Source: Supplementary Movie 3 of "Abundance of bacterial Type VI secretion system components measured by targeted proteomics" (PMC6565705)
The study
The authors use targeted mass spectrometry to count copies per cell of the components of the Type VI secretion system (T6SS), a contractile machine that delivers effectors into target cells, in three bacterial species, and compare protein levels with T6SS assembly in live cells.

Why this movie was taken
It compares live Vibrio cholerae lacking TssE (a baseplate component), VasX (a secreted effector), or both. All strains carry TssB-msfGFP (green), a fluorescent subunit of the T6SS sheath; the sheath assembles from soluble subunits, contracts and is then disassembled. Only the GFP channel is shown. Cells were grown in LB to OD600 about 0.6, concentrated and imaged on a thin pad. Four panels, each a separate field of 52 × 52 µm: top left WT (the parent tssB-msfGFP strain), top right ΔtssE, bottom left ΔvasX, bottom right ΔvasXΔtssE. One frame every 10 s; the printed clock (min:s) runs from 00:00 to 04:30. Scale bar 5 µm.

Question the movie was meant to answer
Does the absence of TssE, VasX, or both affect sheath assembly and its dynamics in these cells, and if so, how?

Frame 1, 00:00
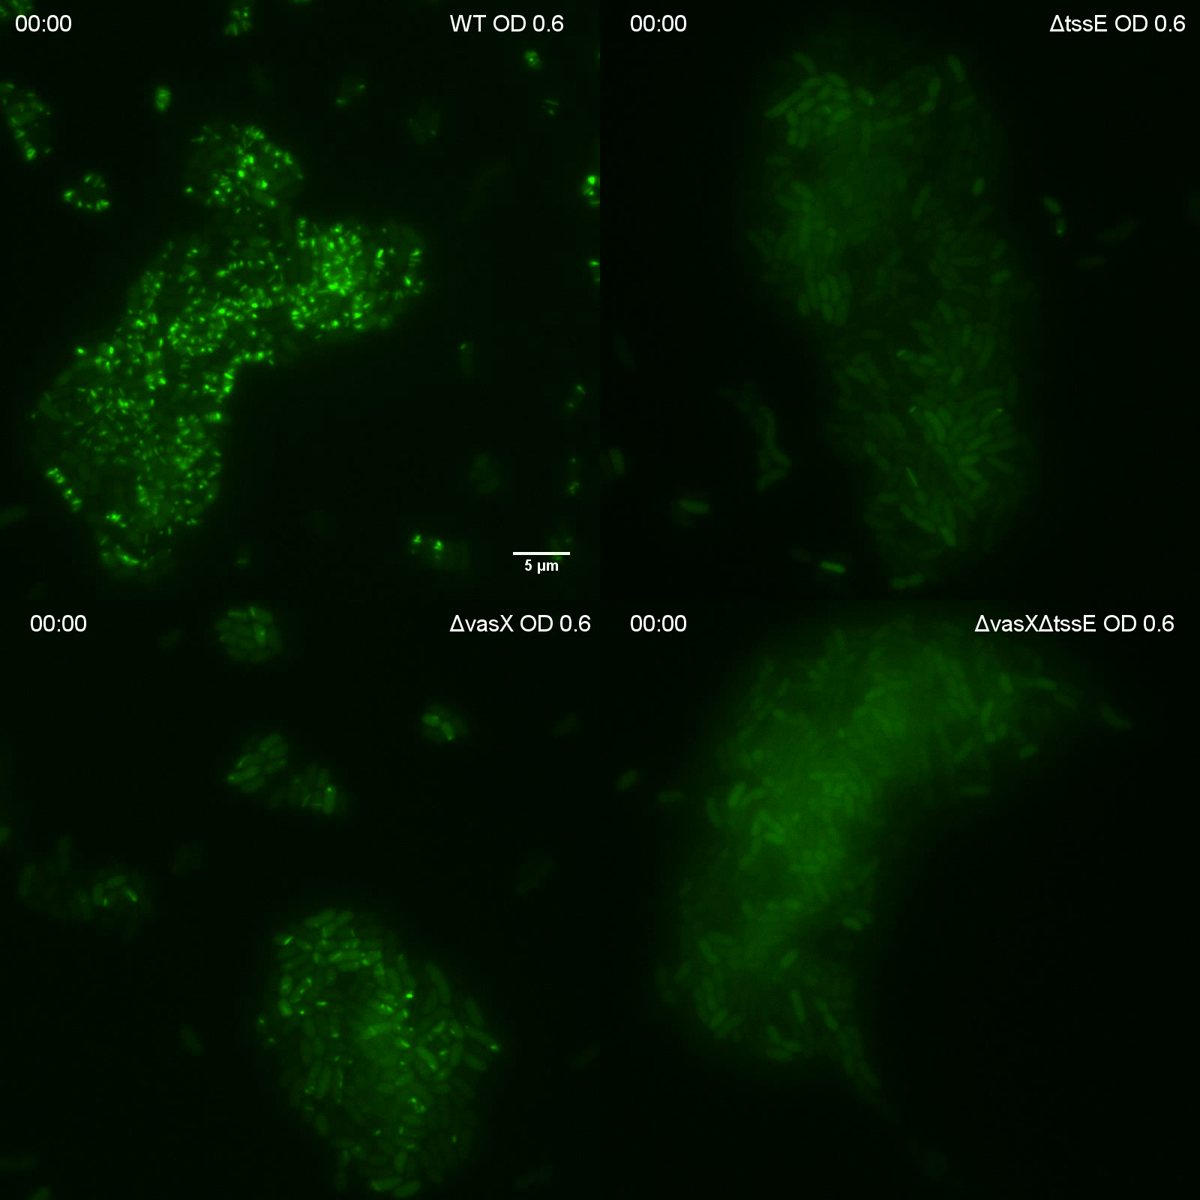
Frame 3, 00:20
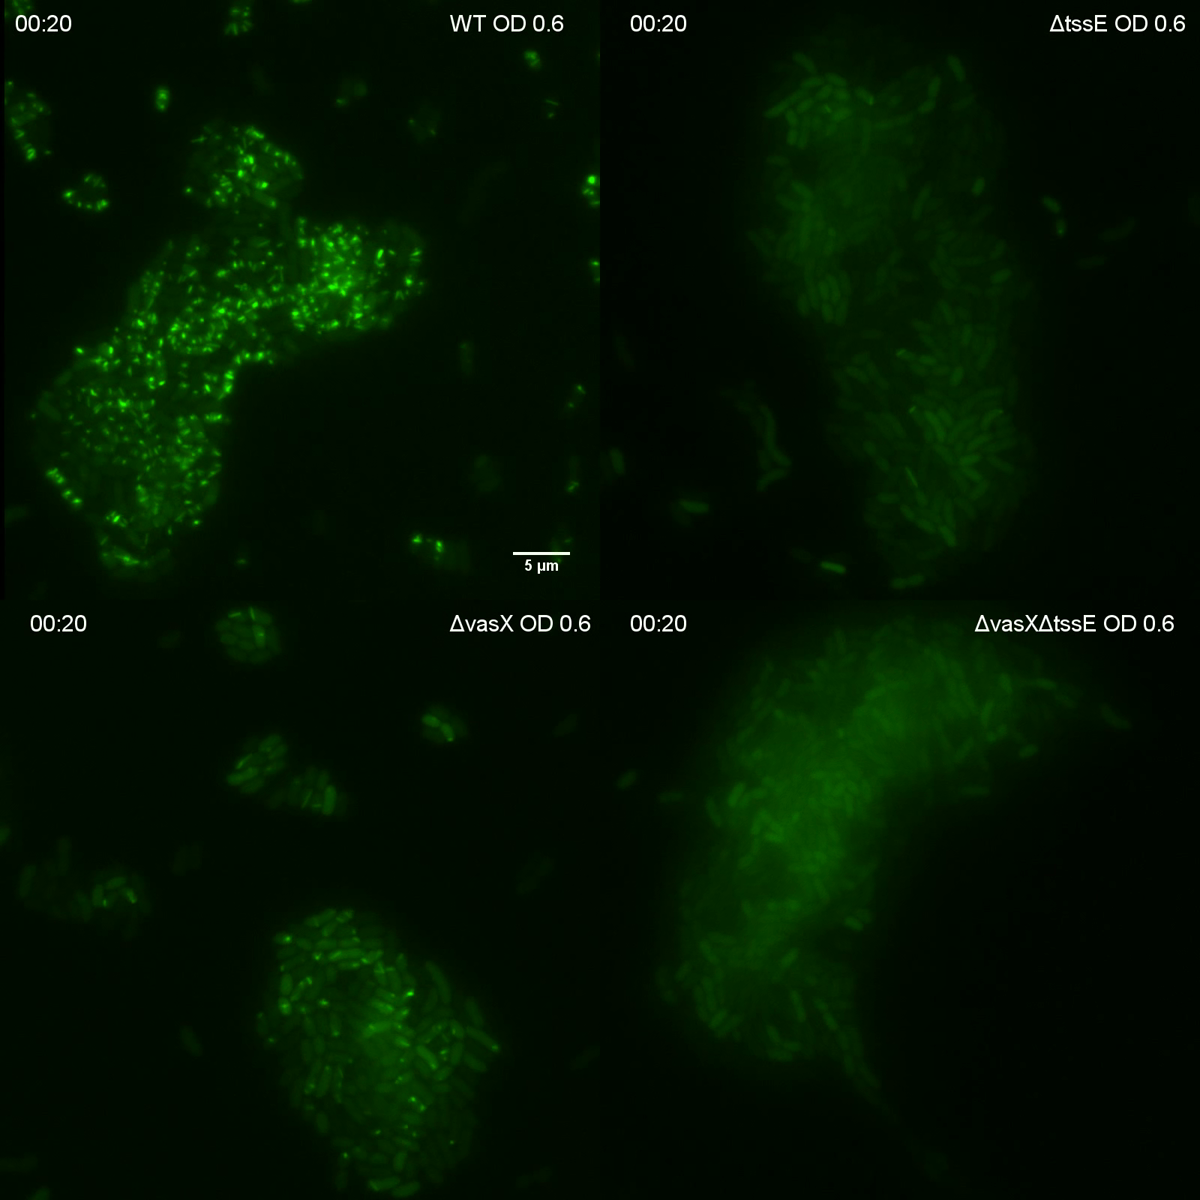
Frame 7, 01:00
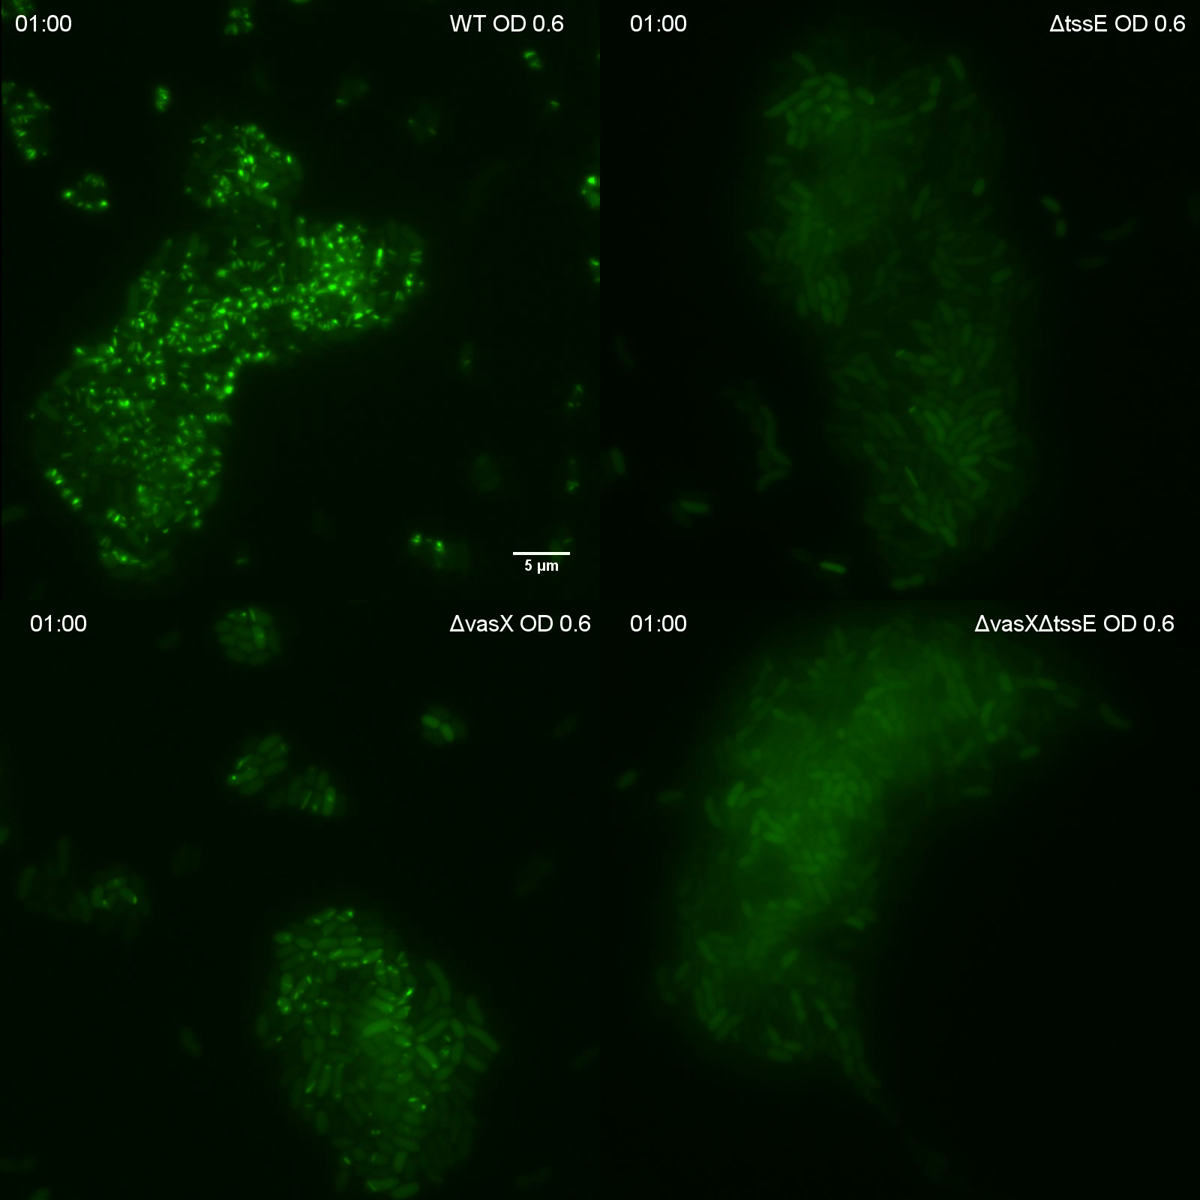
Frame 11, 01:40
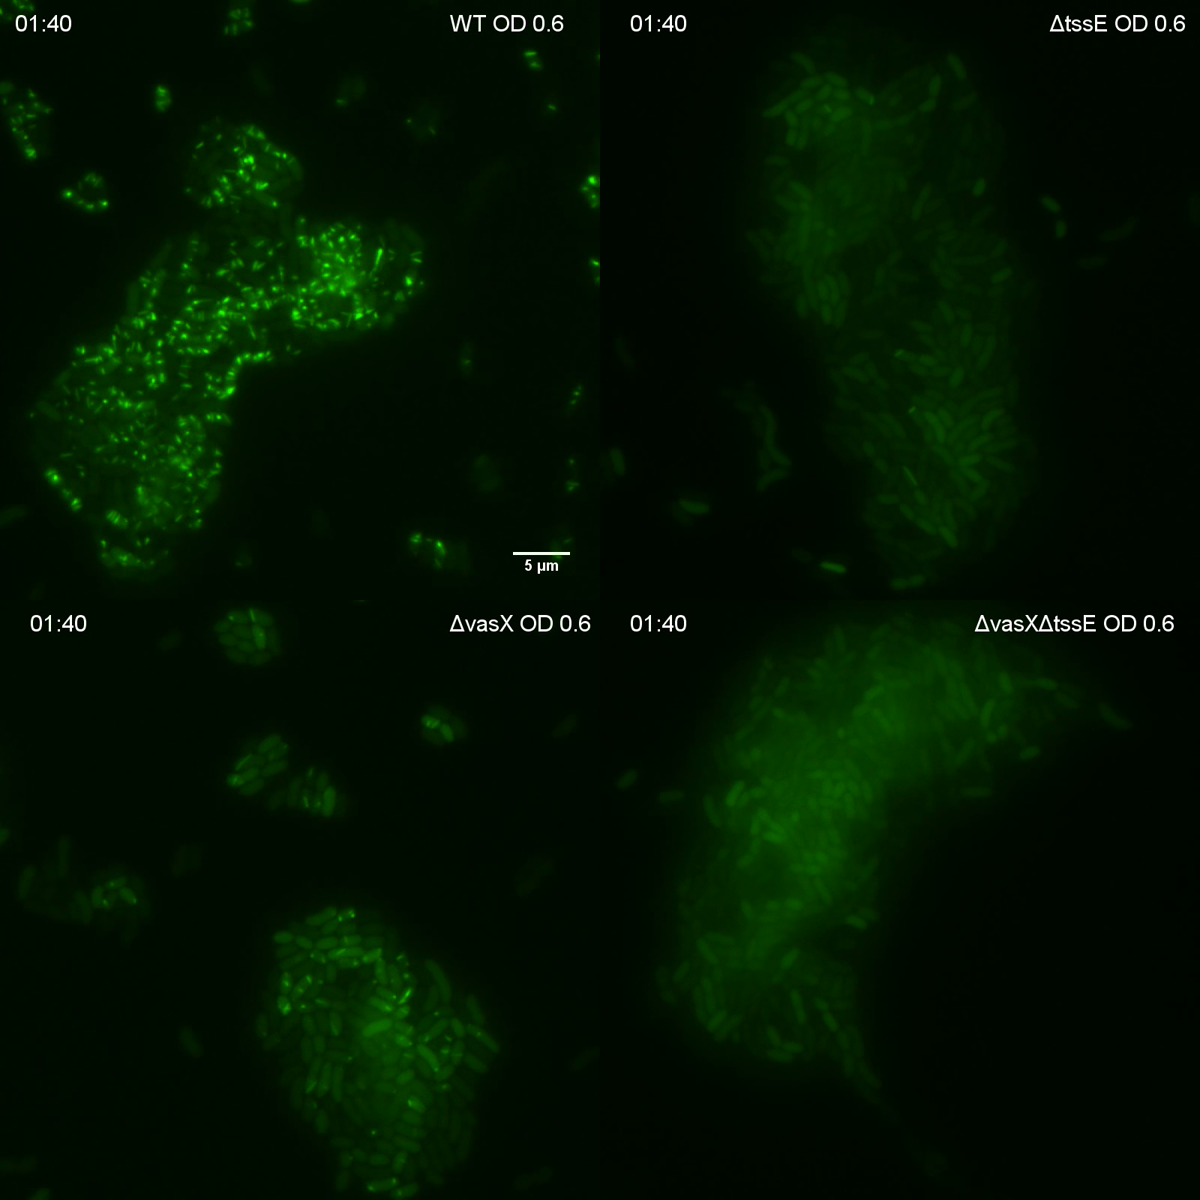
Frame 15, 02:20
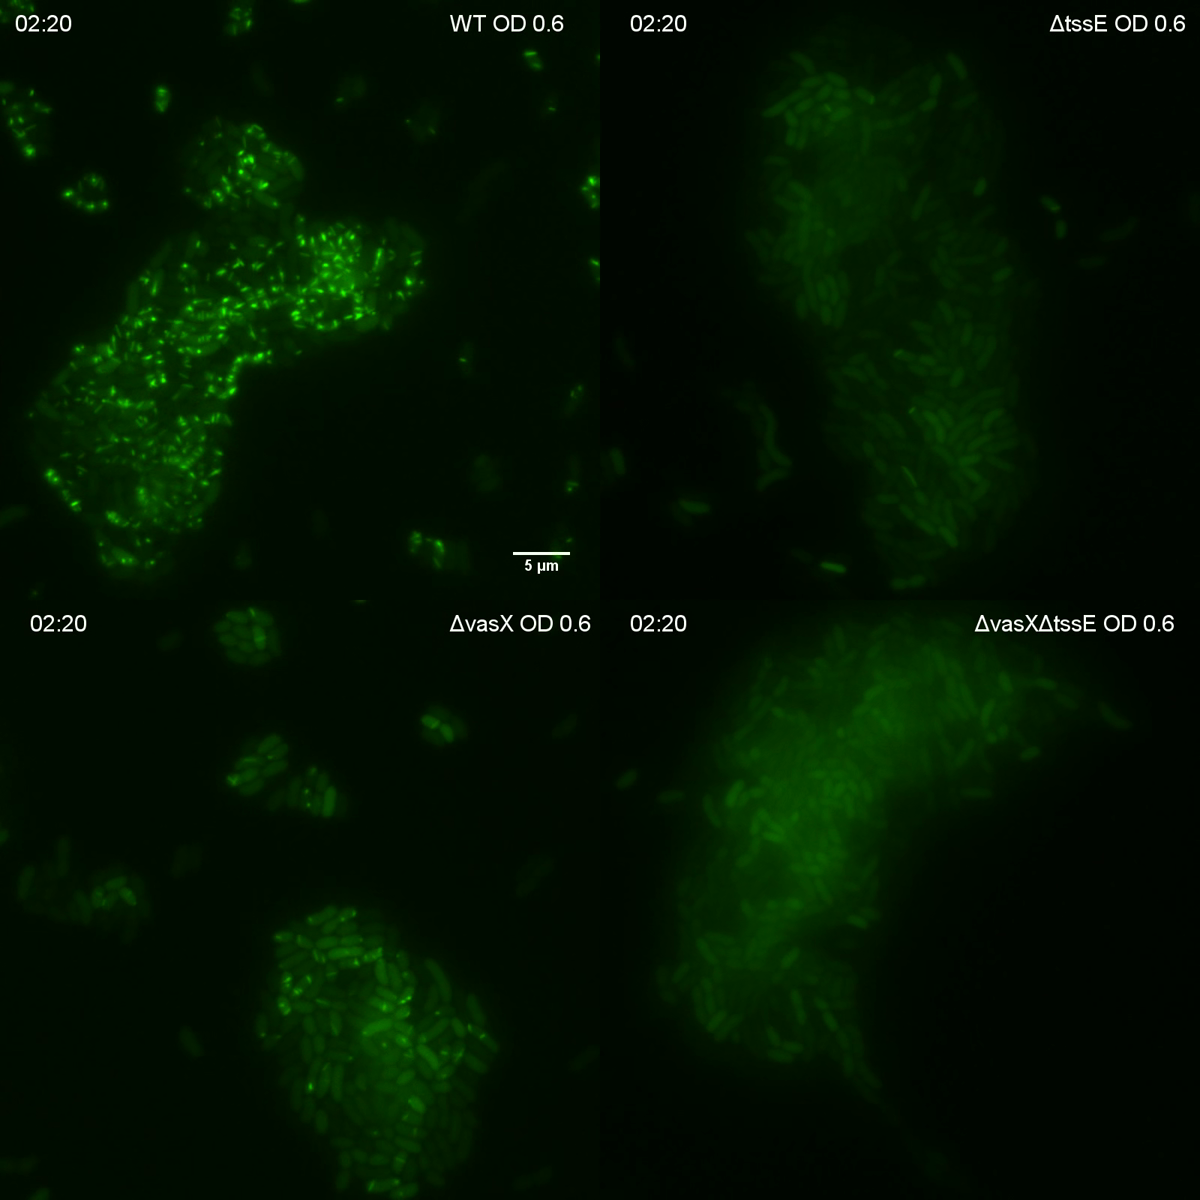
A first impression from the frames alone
A sheath lacking TssE waits over three minutes, then shortens, brightens and vanishes. The frames as tracked in the notes show a line of about 0.6 µm that holds its length until about 03:20, is a compact brighter spot at 03:40, and is gone by 04:10, while neighbouring cells stay equally sharp. A contractile sheath that is then recycled by ClpV should behave in this order, whereas a passive TssB aggregate should not. The notes cite work reporting only polar foci and no contractile sheaths in ΔtssE, so this single event would mean TssE is not strictly required for contraction. My inference is that the long wait reflects a baseplate that is slow to trigger, with TssE perhaps affecting firing as well as starting. It is one event near the resolution limit, and a tilting line would also look like a shorter, brighter spot.

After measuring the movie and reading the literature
Rare TssE-less sheaths wait minutes; some fire
The few Type VI secretion sheaths that cholera bacteria build without the baseplate protein TssE mostly sit unchanged for minutes, and some of them then abruptly shorten and vanish as normal sheaths do, so these structures are not dead clumps.

The Type VI sheath normally grows, snaps to roughly half its length and is taken apart (PMC5511345). Can it do so without TssE, the baseplate protein proposed to hold its first ring?

What could not be tested comes first. ClpV, secretion and depth were not imaged, frames are 10 s apart, and there is one field per condition in compressed display data. Contraction is therefore inferred from shape and brightness.

The reported event is there. A line in the ΔtssE panel holds 0.67-0.72 µm for twenty frames, shortens to 0.53, 0.46 and 0.40 µm at 03:20-03:40 while its peak rises from 35 to 55, fragments by 04:00 and is gone at 04:10; neighbours stay sharp. An automatic rule also triggered on 2 of 8 persistent foci in this faint panel, so the single event rests on its trace.

The brighter Movie 4 supplies the test. Of 81 starting ΔtssE foci, 17 were lost; 8 of these shortened and brightened just before loss, against 0 of 64 persistent foci. Six did not and three were too short to score. Tilt or passive clumping is a poor fit. At the same threshold the ΔvasXΔtssE panel had no foci, as Fig. 5a states.

The wait is also visible in numbers. Foci still in place after 120 s: 69 of 82, 9 of 13 and 50 of 60 in three fields without TssE; 4 of 81, 4 of 104, 5 of 25 and 25 of 207 in four fields with it. In the double mutant, restoring vasX leaves persistence while restoring tssE gives turnover. Newly formed foci point the same way but number only 7, 2 and 7 without TssE. Two looser analyses did not separate new foci, so this part is weaker. Most persistent foci, 45 of 64, are elongated, but some could be inert.

The source paper already says ΔtssE activity is reduced, not abolished, and counts structures; PMC5797969 reports a 140-fold fall. PMC7545191 reports no contractile sheaths in such mutants, which these movies oppose. What I did not find in print is the dwell or the firing count; the two earlier papers cited for residual activity could not be read.

Cause is open. TssE may help trigger firing, or the rare survivors may be a distinct class, perhaps with VasX in TssE's place, as the authors speculate for assembly. I put contraction at 0.9, longer dwell at 0.8 and a direct triggering role at 0.4. Fast imaging of newly formed sheaths with labelled ClpV and a non-contractile control would decide.

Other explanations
1) Tilt or focus loss: about 5% for the sequence as a whole. Against: 8/17 lost foci but 0/64 persistent foci meet the rule in Movie 4, with travel or fragmentation afterwards. For: 2/8 persistent foci in the faint Movie 3 panel also meet it.
2) Inert TssB aggregates: about 3% for firing events, perhaps 20% of static foci. Against: 45/64 are elongated, new lines form, and ΔvasXΔtssE OD 1.5 has 0 foci at the threshold giving 81 in ΔtssE. For: some static spots are round, 6 lost foci show no compaction, and at low threshold the double mutant yields 23 weak peaks (threshold 4).
3) Survivor subclass, e.g. assemblies with VasX replacing TssE (authors' speculation) that fire slowly for their own reason: about 35%. Cannot be separated from a direct TssE role.
4) Sampling: starting foci over-represent long-lived ones in every strain. New foci avoid this; tight-follower survival at 120 s is 0.71 (n=7, ΔtssE Movie 4), 1.0 (n=2, Movie 3), 0.69 (n=7, +vasX) against 0.11 (n=96), 0.41 (n=70), 0.22 (n=9), 0.29 (n=159) with TssE: same direction, small numbers.
5) Less triggering by neighbours in sparse-sheath fields: about 15%; sparse ΔvasX OD 0.6 turns over fast, which weakens it.
6) Tracking, crowding and display scaling: about 10% as the whole cause. Sheath movement ends tight tracks sooner in active strains; the looser follower still gives the same direction for starting foci.

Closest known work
Nearest opened: PMC6565705 (source): residual assembly without TssE, counted only. PMC5797969 (opened, ΔtssE section): V. cholerae 2740-80, sheath frequency falls 140-fold without tssE, stills; also says contracted sheaths often detach before disassembly, matching the moving spots; no ΔtssE dwell time in the section read. What is left as new: persistence of the residual sheaths and the count of firing-like endings. PMC7545191 (opened, TssE passages): ΔtssE had low-level polar foci and 'no MC-BP mutant exhibited contractile sheath-tube assembly'; this conflicts with the present movies. PMC3166118 (opened): VCA0109 deletion (tssE by gene naming) in V52 abolished bulk Hcp secretion and killing. PMC5511345 (opened, passages): defines extension, contraction, disassembly in VipA-msfGFP V. cholerae; nothing on tssE deletion returned. PMC5813253 (opened, passages): TssE proposed to connect first sheath ring to baseplate. PMC4604203 (opened, passages): TssE among proteins needed for proper Hcp tubes. PMC3527127 (tried; recalled as Basler 2012, ref 17): not in open collection. Vettiger & Basler 2016 (recalled as ref 53): searched, not found. Either may already describe ΔtssE dynamics.

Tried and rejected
Results against or weakening the reading: (a) an early linking tracker gave short lives for new ΔtssE tracks (0.26-0.36 at 60 s in Movie 4; 0.09-0.24 for +vasX), no longer than with TssE; it was fragmenting near-threshold foci, and its starting-foci survival was also lower for Movie 3 ΔtssE (0.54 at 120 s). (b) The loose 4-px follower gave high survival for new foci WITH TssE in crowded fields (ΔvasX OD 1.5 0.84 at 180 s, n=19; +tssE 0.77 at 120 s, n=44), not different from ΔtssE (n=4); the 2-px follower reduced these to 0.33 and 0.29, consistent with hopping between neighbours, but the choice of radius matters. (c) Pixel overlap put crowded WT and ΔvasX OD 1.5 at 0.61-0.67 after 240 s, near ΔtssE 0.67-0.74; chance overlap is high there. (d) Several new ΔtssE foci in the a check gallery appear already compact or are reorienting foci, so new n is even smaller. (e) (149,240) was a reorienting focus and was dropped; (179,384) looks like firing by eye but fails the rule, and (143,259) passes it but its fitted length is ambiguous. Movie 6 detection picked up whole cells. The ΔvasXΔtssE run in a check failed on an empty list; repeated in a check.

